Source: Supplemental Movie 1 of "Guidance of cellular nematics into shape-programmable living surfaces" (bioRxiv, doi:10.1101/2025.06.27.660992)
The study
The authors grow sheets of NIH-3T3 mouse fibroblasts, which are elongated cells, and study how local cell alignment ("nematic order") relates to the forces in the sheet and its shape. Places where the alignment is locally disrupted are called topological defects.

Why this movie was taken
It is part of the basic description of the starting system, before any patterning or detachment. The monolayer is unconfined, on a soft elastomer (about 3 kPa) coated with fibronectin and fluorescent tracers; no drug treatment is mentioned for this movie. It is a single panel of phase contrast in greyscale, with no fluorescent marker shown; defects are not marked in the two frames seen. The printed clock runs from 0 h to 22 h over 135 frames (about 10 min per frame if evenly spaced, which is inferred). Scale bar 100 µm.

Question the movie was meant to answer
How do individual cells, the pattern of cell alignment and the topological defects behave over time in an unconfined fibroblast monolayer?

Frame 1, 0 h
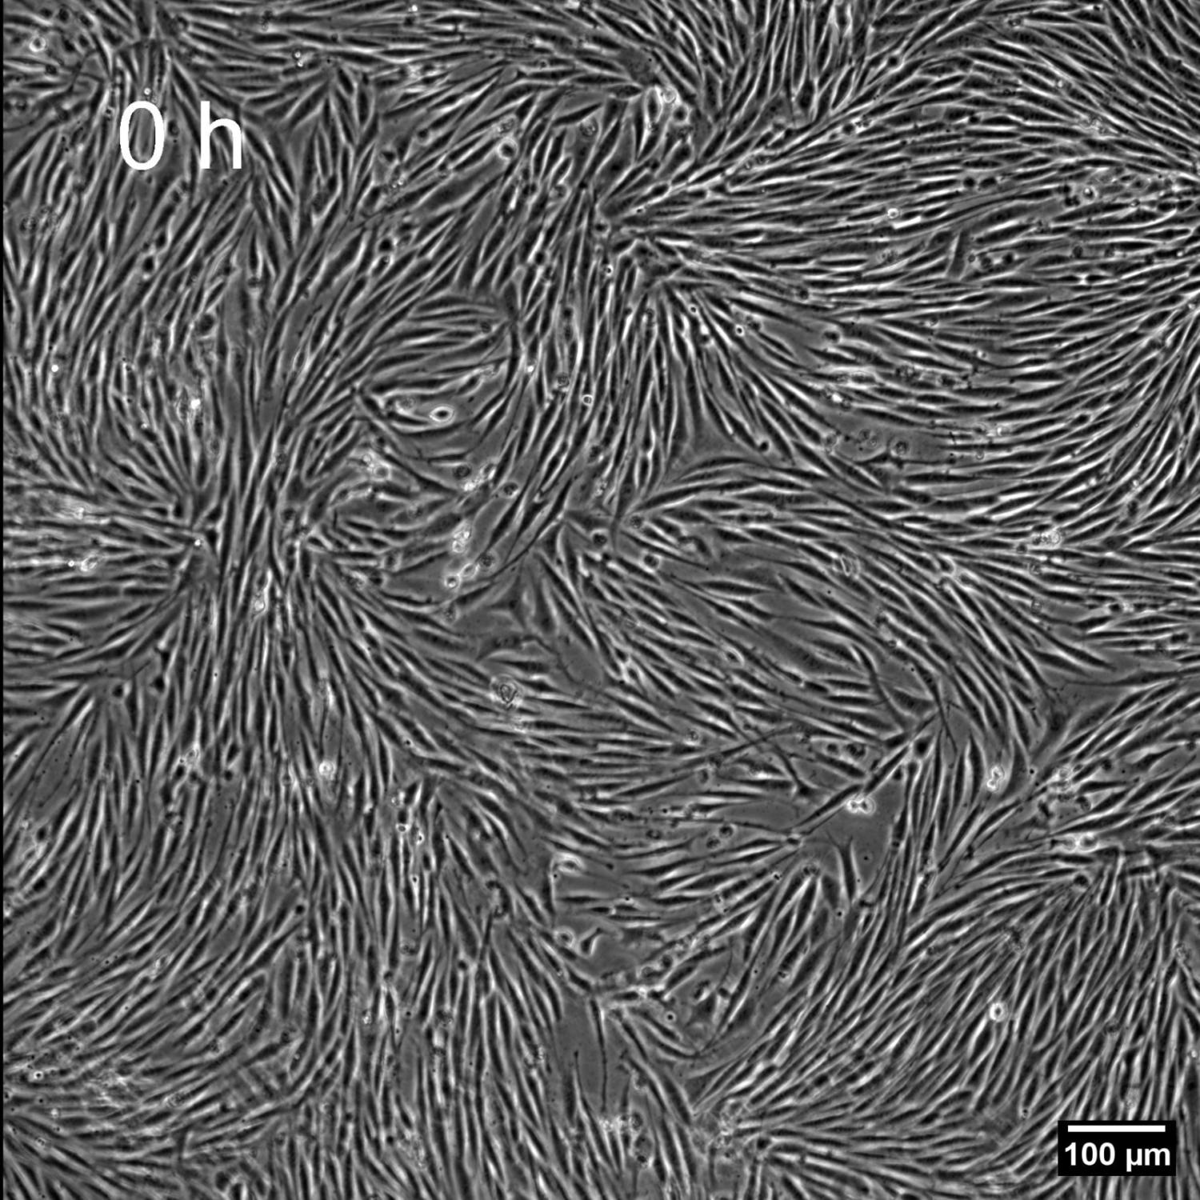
This is a sheet of NIH-3T3 fibroblasts, spindle-shaped cells that pull on fibronectin through integrin adhesions and contractile actomyosin. In crowded fibroblast cultures generally, cells crawl back and forth along their long axes and neighbours line up mainly by steric contact, with little strong cell-cell adhesion (PMC10372565). The sheet thus behaves as a nematic, in which cells share an axis but no common head or tail. Domains that settle on different axes cannot all be reconciled, and the mismatch is left as topological defects, where stress and flow may differ from the surroundings. The movie asks whether cells, alignment and defects keep moving or settle over 22 h.

The monolayer is already near confluent and locally well ordered: cells run parallel for hundreds of micrometres, with domains bending into one another. In the close-up, two fans of cells converge on opposite flanks of a column of parallel cells, each resembling a comet-like +1/2 defect, with tips about 155 µm apart. Near the centre of the field, three domains meet around a triangular, sparsely filled area, probably a trefoil −1/2 defect. Such junctions hold flatter cells or gaps, and the largest loosely packed, poorly ordered ground lies below the centre and beside the comet-like tip to its right, so packing is uneven. Scattered rounded, bright cells are probably dividing or dying; one frame cannot distinguish these, nor show movement.

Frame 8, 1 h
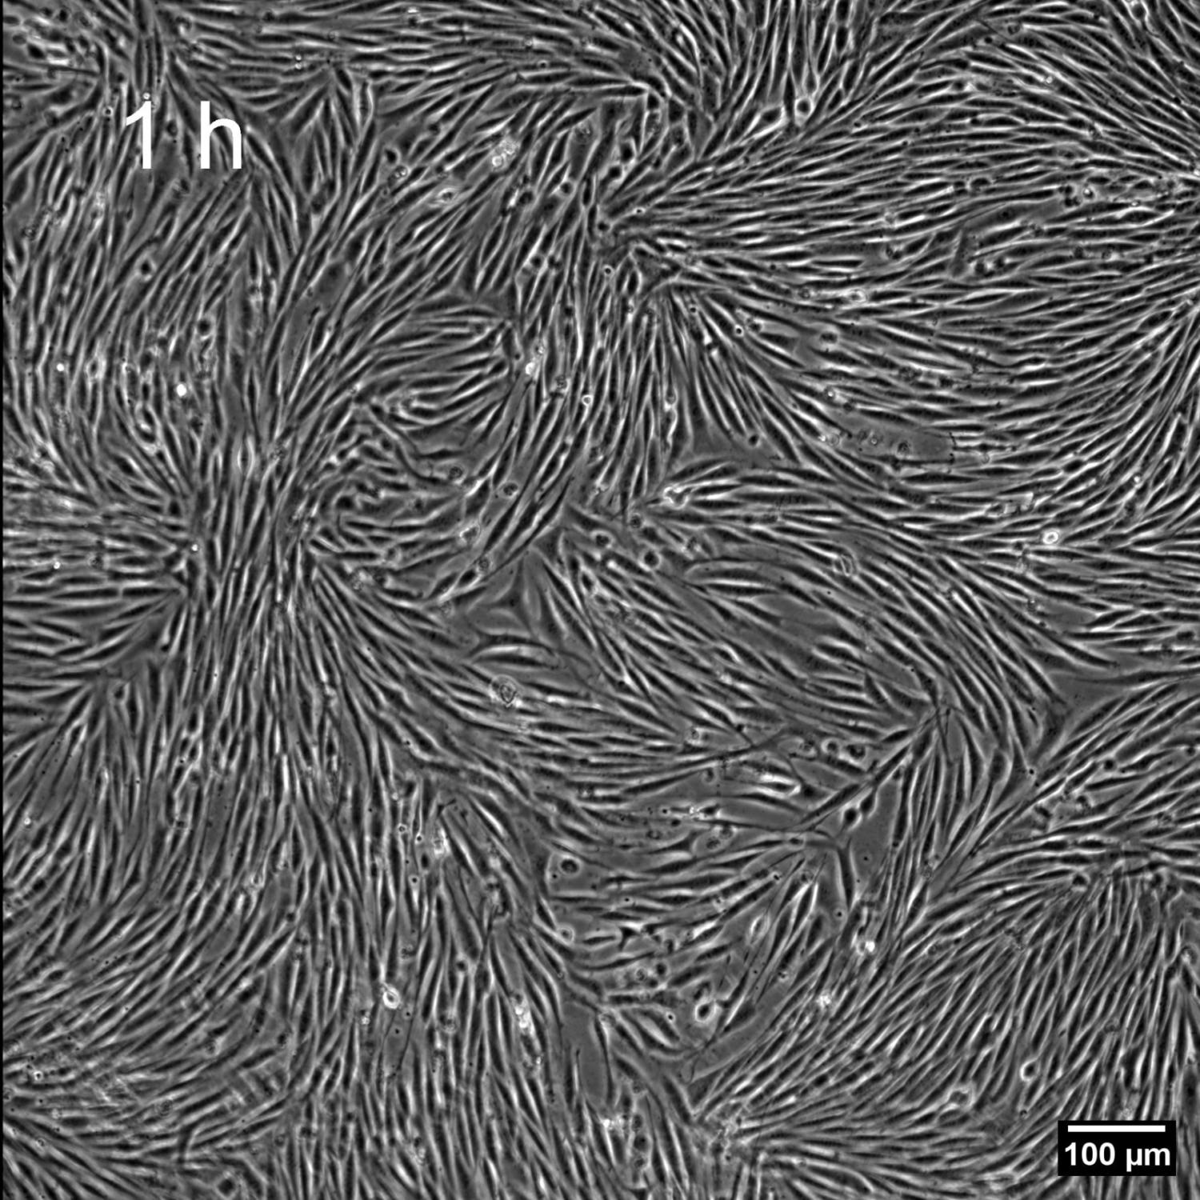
The sheet adds cells within its existing alignment pattern: individuals move and divide over minutes, while the domains barely reorient in an hour. The two opposed fans still converge on the same column of parallel cells, and the trefoil-like junction near the centre keeps its triangular pocket of flatter cells. Spindle cells shift only slightly, mostly along their neighbours' axis. This fits motility constrained by crowding and adhesion, though friction with the fibronectin substrate could also hold the defects in place.

Several of the rounded cells can now be read as probable divisions. Above the fans, two cells round up, become lobed and blebbed, then flatten back into the layer within tens of minutes, as expected when mitotic cells loosen their adhesions, undergo cytokinesis and respread. The large rounded cell in the lens-shaped domain beside the column is likewise replaced by spindle-shaped cells lying along the local axis, so daughters probably take their orientation from neighbours. Small, persistently bright bodies may still be dead cells.

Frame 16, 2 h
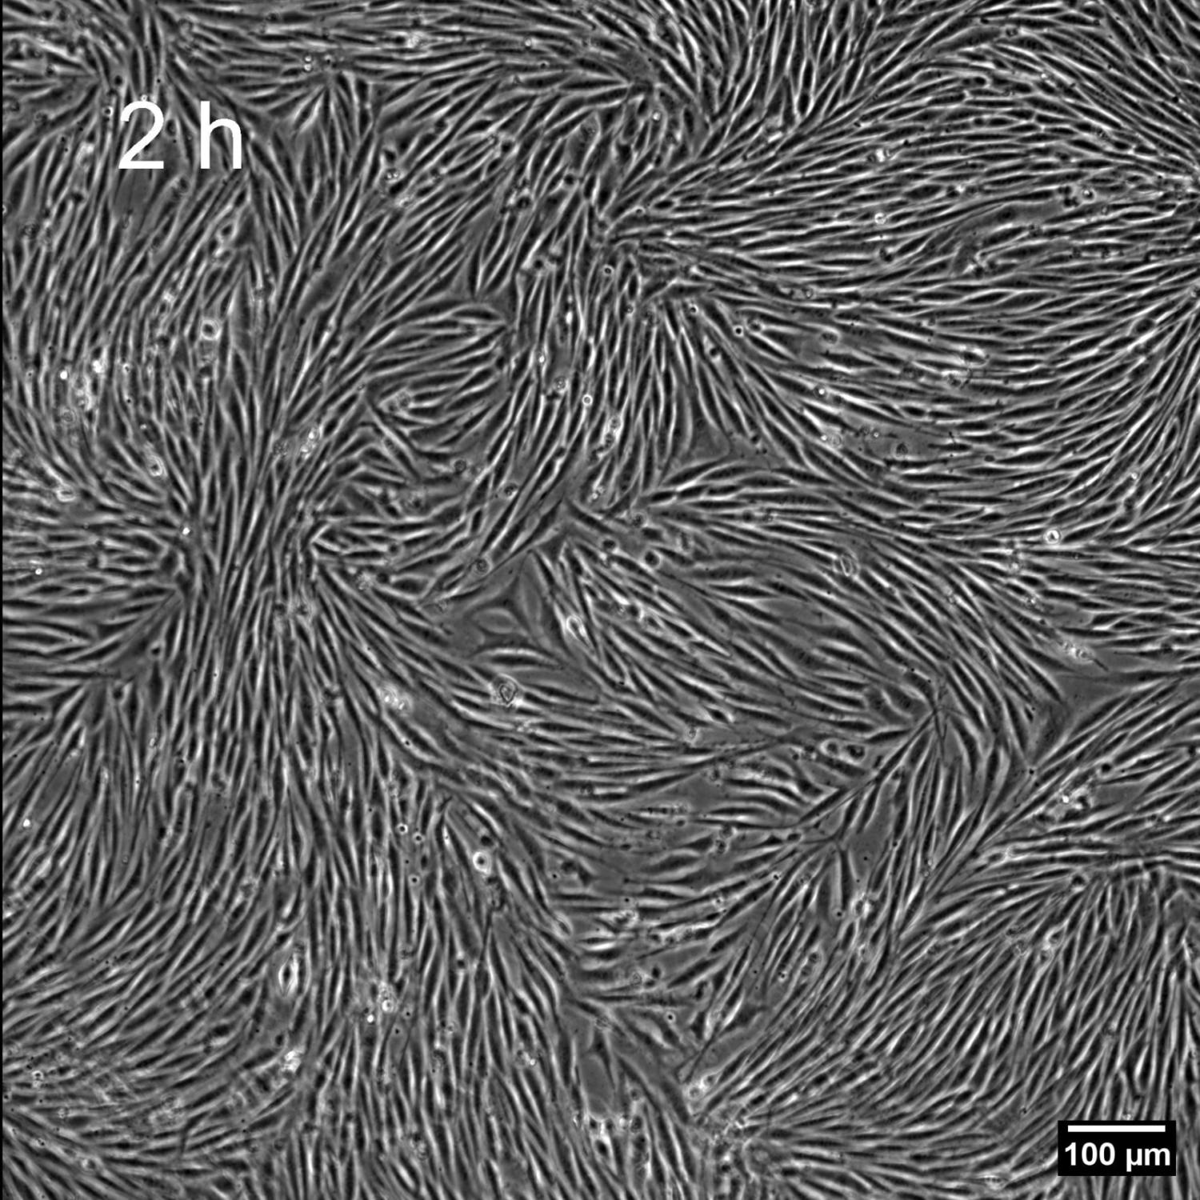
The sheet keeps proliferating without losing its order: cells round up and return to the layer in well under an hour. At the top of the parallel column, a cell rounds up, becomes a two-lobed pair stacked along the column, then disappears among spindle-shaped neighbours. Another pair forms at an oblique angle in the cells curving away from the column, again close to the local axis. Elongated cells often divide along their long axis, so crowded neighbours may guide the spindle here and limit how much division disturbs alignment; two examples cannot establish a rule.

The defects persist but are not frozen. The left fan still ends on the column's flank, yet its core has slid roughly 20–30 µm along that flank as cells at its edge turn, while the opposite fan shifts less. The central trefoil-like junction keeps its sparse pocket. Below the centre and beside the comet-like tip, loosely packed ground is also shrinking as spindles spread or slide in along the local axis. Beside the right-hand fan, some hooked cells appear straighter, suggesting small local realignment. A small bright body at the tip of the left fan barely changes, unlike the mitotic cells, so it is probably dead material.

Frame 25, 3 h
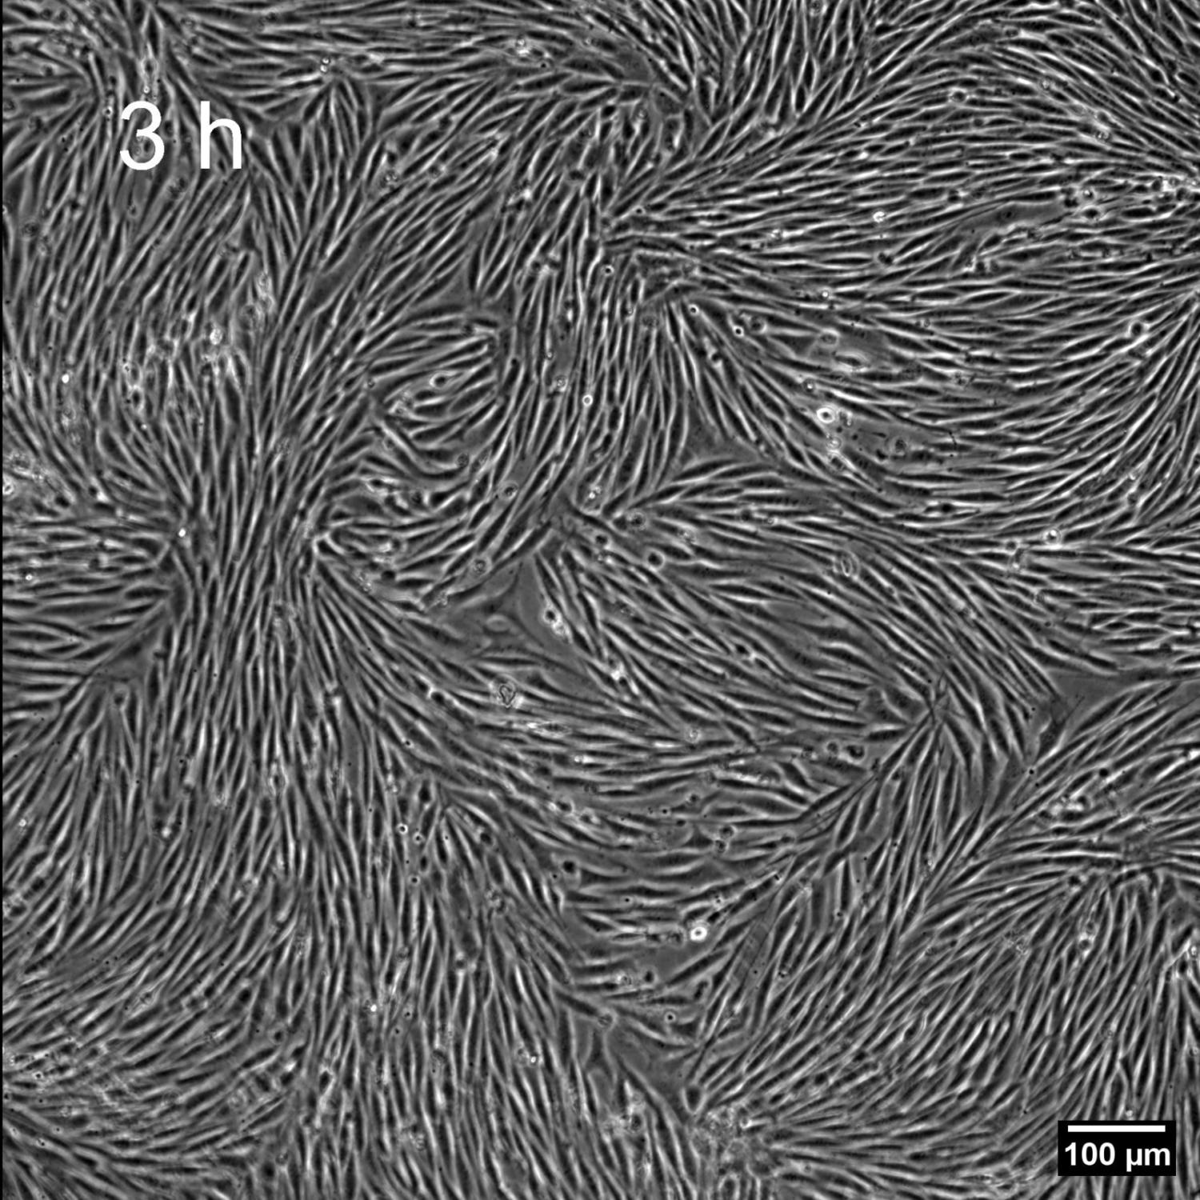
The sheet is filling its loosest ground while cells turn over within a largely stable alignment pattern, with no net flow at this scale. Beside the comet-like tip right of the centre, a bare-looking patch has almost closed by 3 h as aligned spindles occupy it. Local motion runs mainly along the cell axis at roughly 2 µm/h, so sliding and spreading probably fill such space.

Within the right-hand fan, just behind its tip, a cell rounds up, becomes elongated and tilted, then merges back among spindle-shaped neighbours within about half an hour, probably a division. Beside the sparse central pocket, a bright rounded cell also lengthens along its domain and disappears, and new rounded cells stand in the same domain at 3 h. Proliferation therefore continues close to defects, though these few events do not show that defects promote it.

Both fan tips still abut the column and the trefoil-like pocket stays open, its flat cell persisting. Hooked cells beside the right-hand fan still curve, so any straightening is minor. The bright body at the left fan's tip persists unchanged, supporting dead material over mitosis.

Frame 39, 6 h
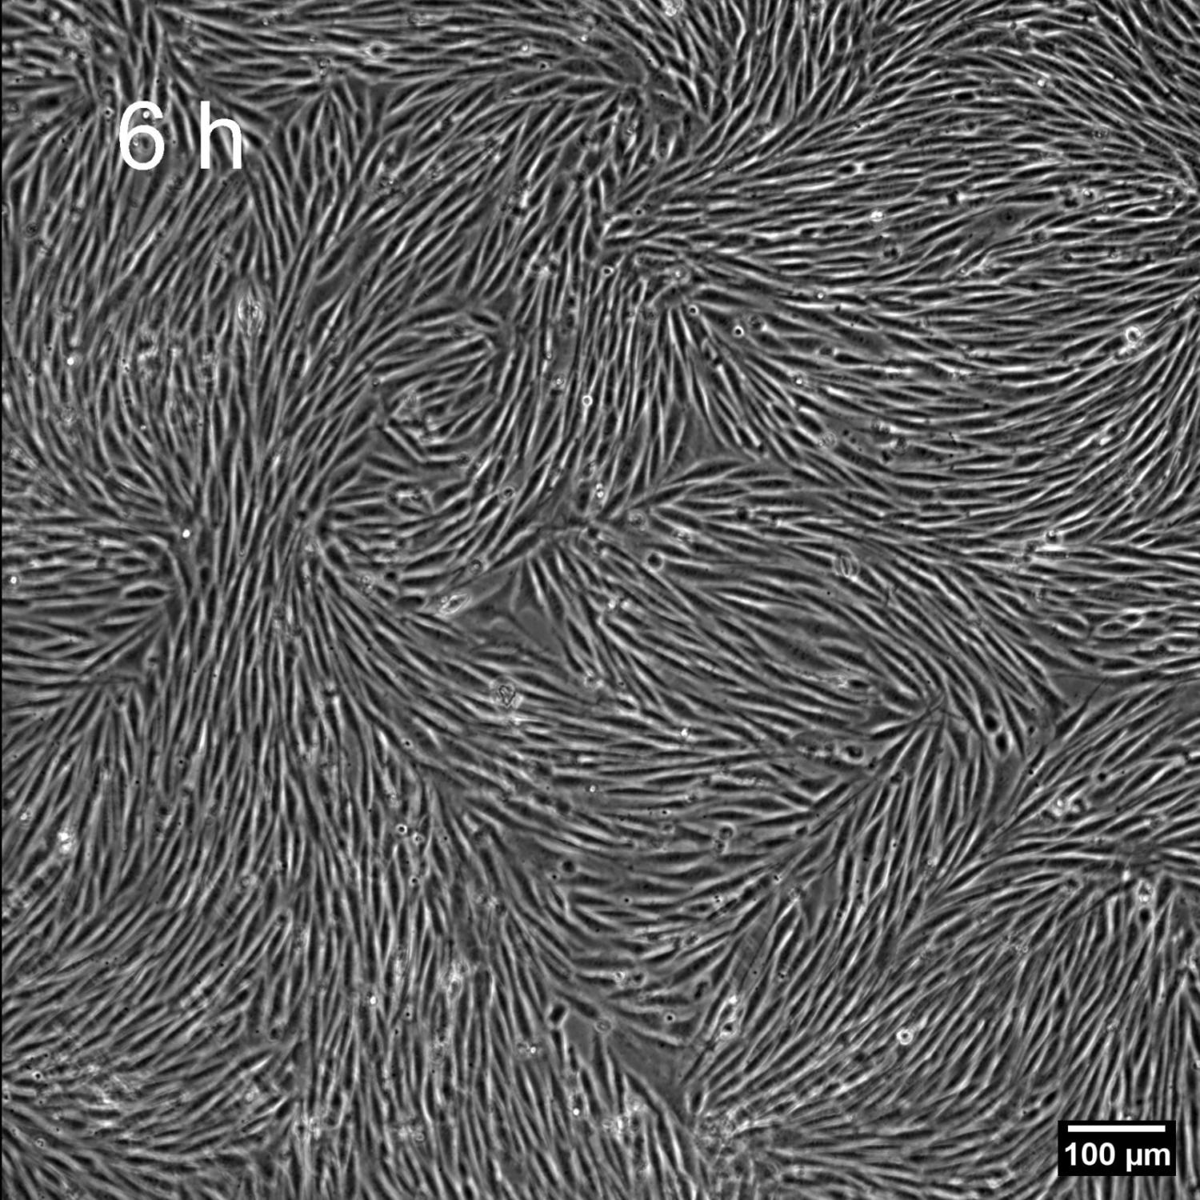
The sheet keeps proliferating and is evening out its packing within the domains, while the defects stay almost where they were. In the large domain to the right of the parallel column, rounded cells beside a loosely packed patch disappear within about an hour, and by 6 h spindle cells lie across much of that patch along the local axis. Most were probably dividing cells whose daughters respread, though sideways crawling by neighbours could also fill the space. The poorly ordered ground below the centre has also become a smoother curved band of spindles.

The triangular pockets where domains meet remain open but shrink: the central one has lost about a third of its bare-looking area as its flat cell changes outline, and the gap near the right edge is also smaller. A smaller pocket above and to the right of the central one stays open even after a bright cell pair, probably a division, forms and flattens alongside it. Cells arriving in these places have no single axis to join, which may slow filling. The opposed fans still abut the column, so several divisions have not dislodged these defects, consistent with crowding and substrate adhesion restraining collective flow.

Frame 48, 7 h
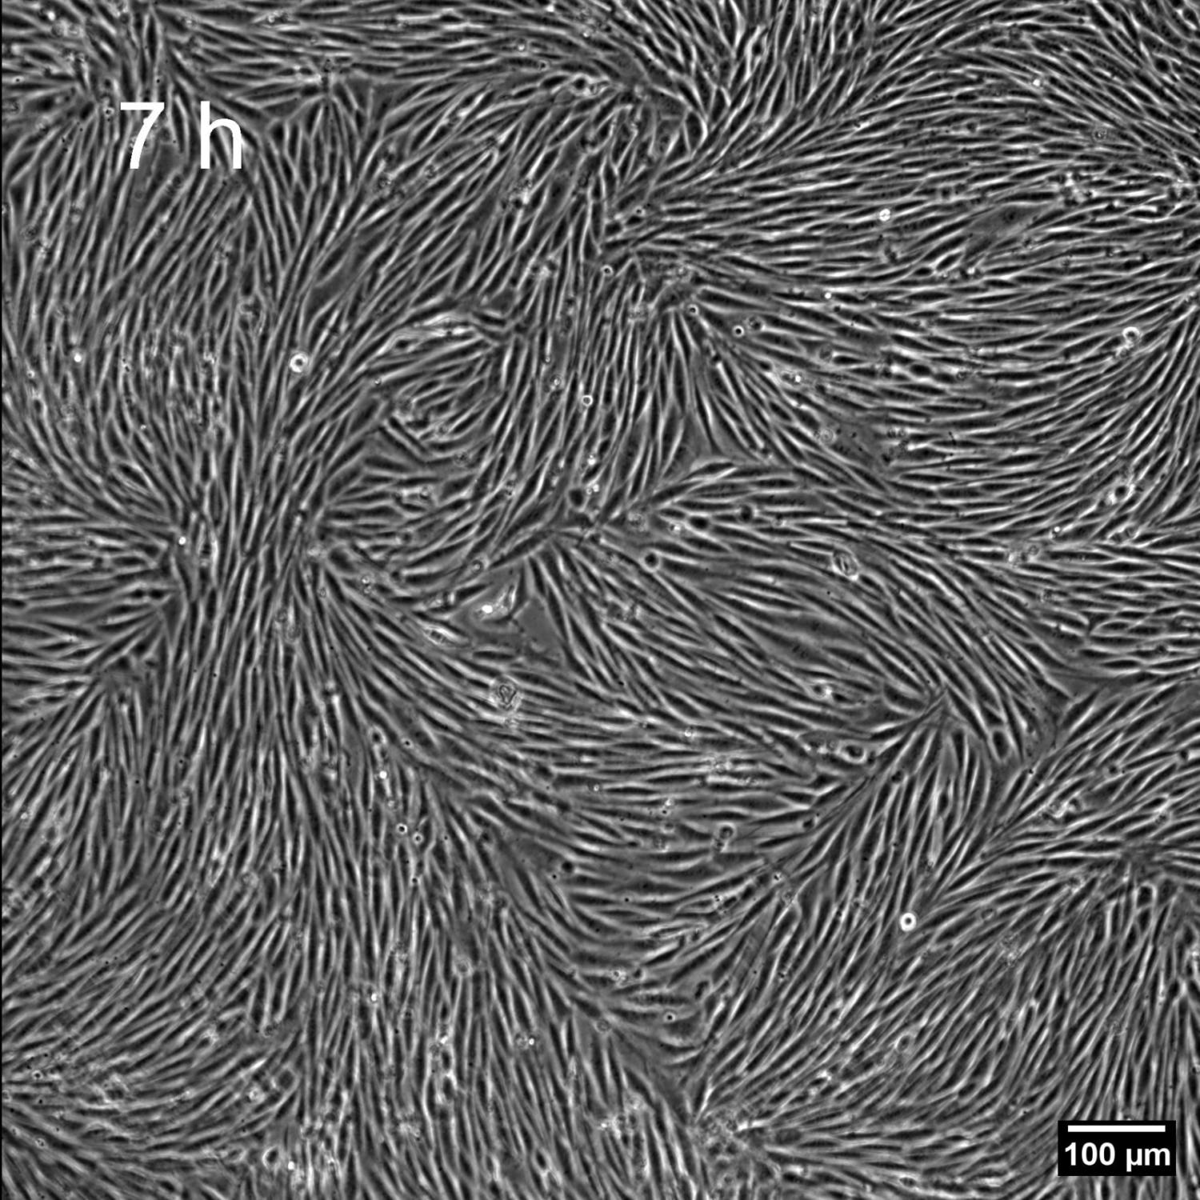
The sheet keeps dividing right at its defects, and the divisions still do not shift them. At the lower edge of the left fan, cells round up and flatten again within a few tens of minutes, close to where the fan meets the column. In the column, a bright, elongated cell aligned with its neighbours fades into the layer, probably daughters respreading along the local axis. On the column's upper right flank, another cell rounds abruptly about half an hour before 7 h and stays a bright ring; mitotic entry and death look alike at this stage. Both fans still converge on the column.

The central trefoil-like pocket is livelier. The bright cell at its left end respreads early, then a cell inside contracts and rounds for about 20 min, leaving bare-looking substrate to its right, and by 7 h has become a bright, blebbed and apparently two-part body. This looks more like division than simple retraction. Pocket cells keep changing between broad, angular and compact outlines, whereas packed neighbours stay spindle-shaped, so lateral crowding probably helps hold the spindle form. The pocket stays open through ongoing remodelling, though it is smaller than at 6 h.

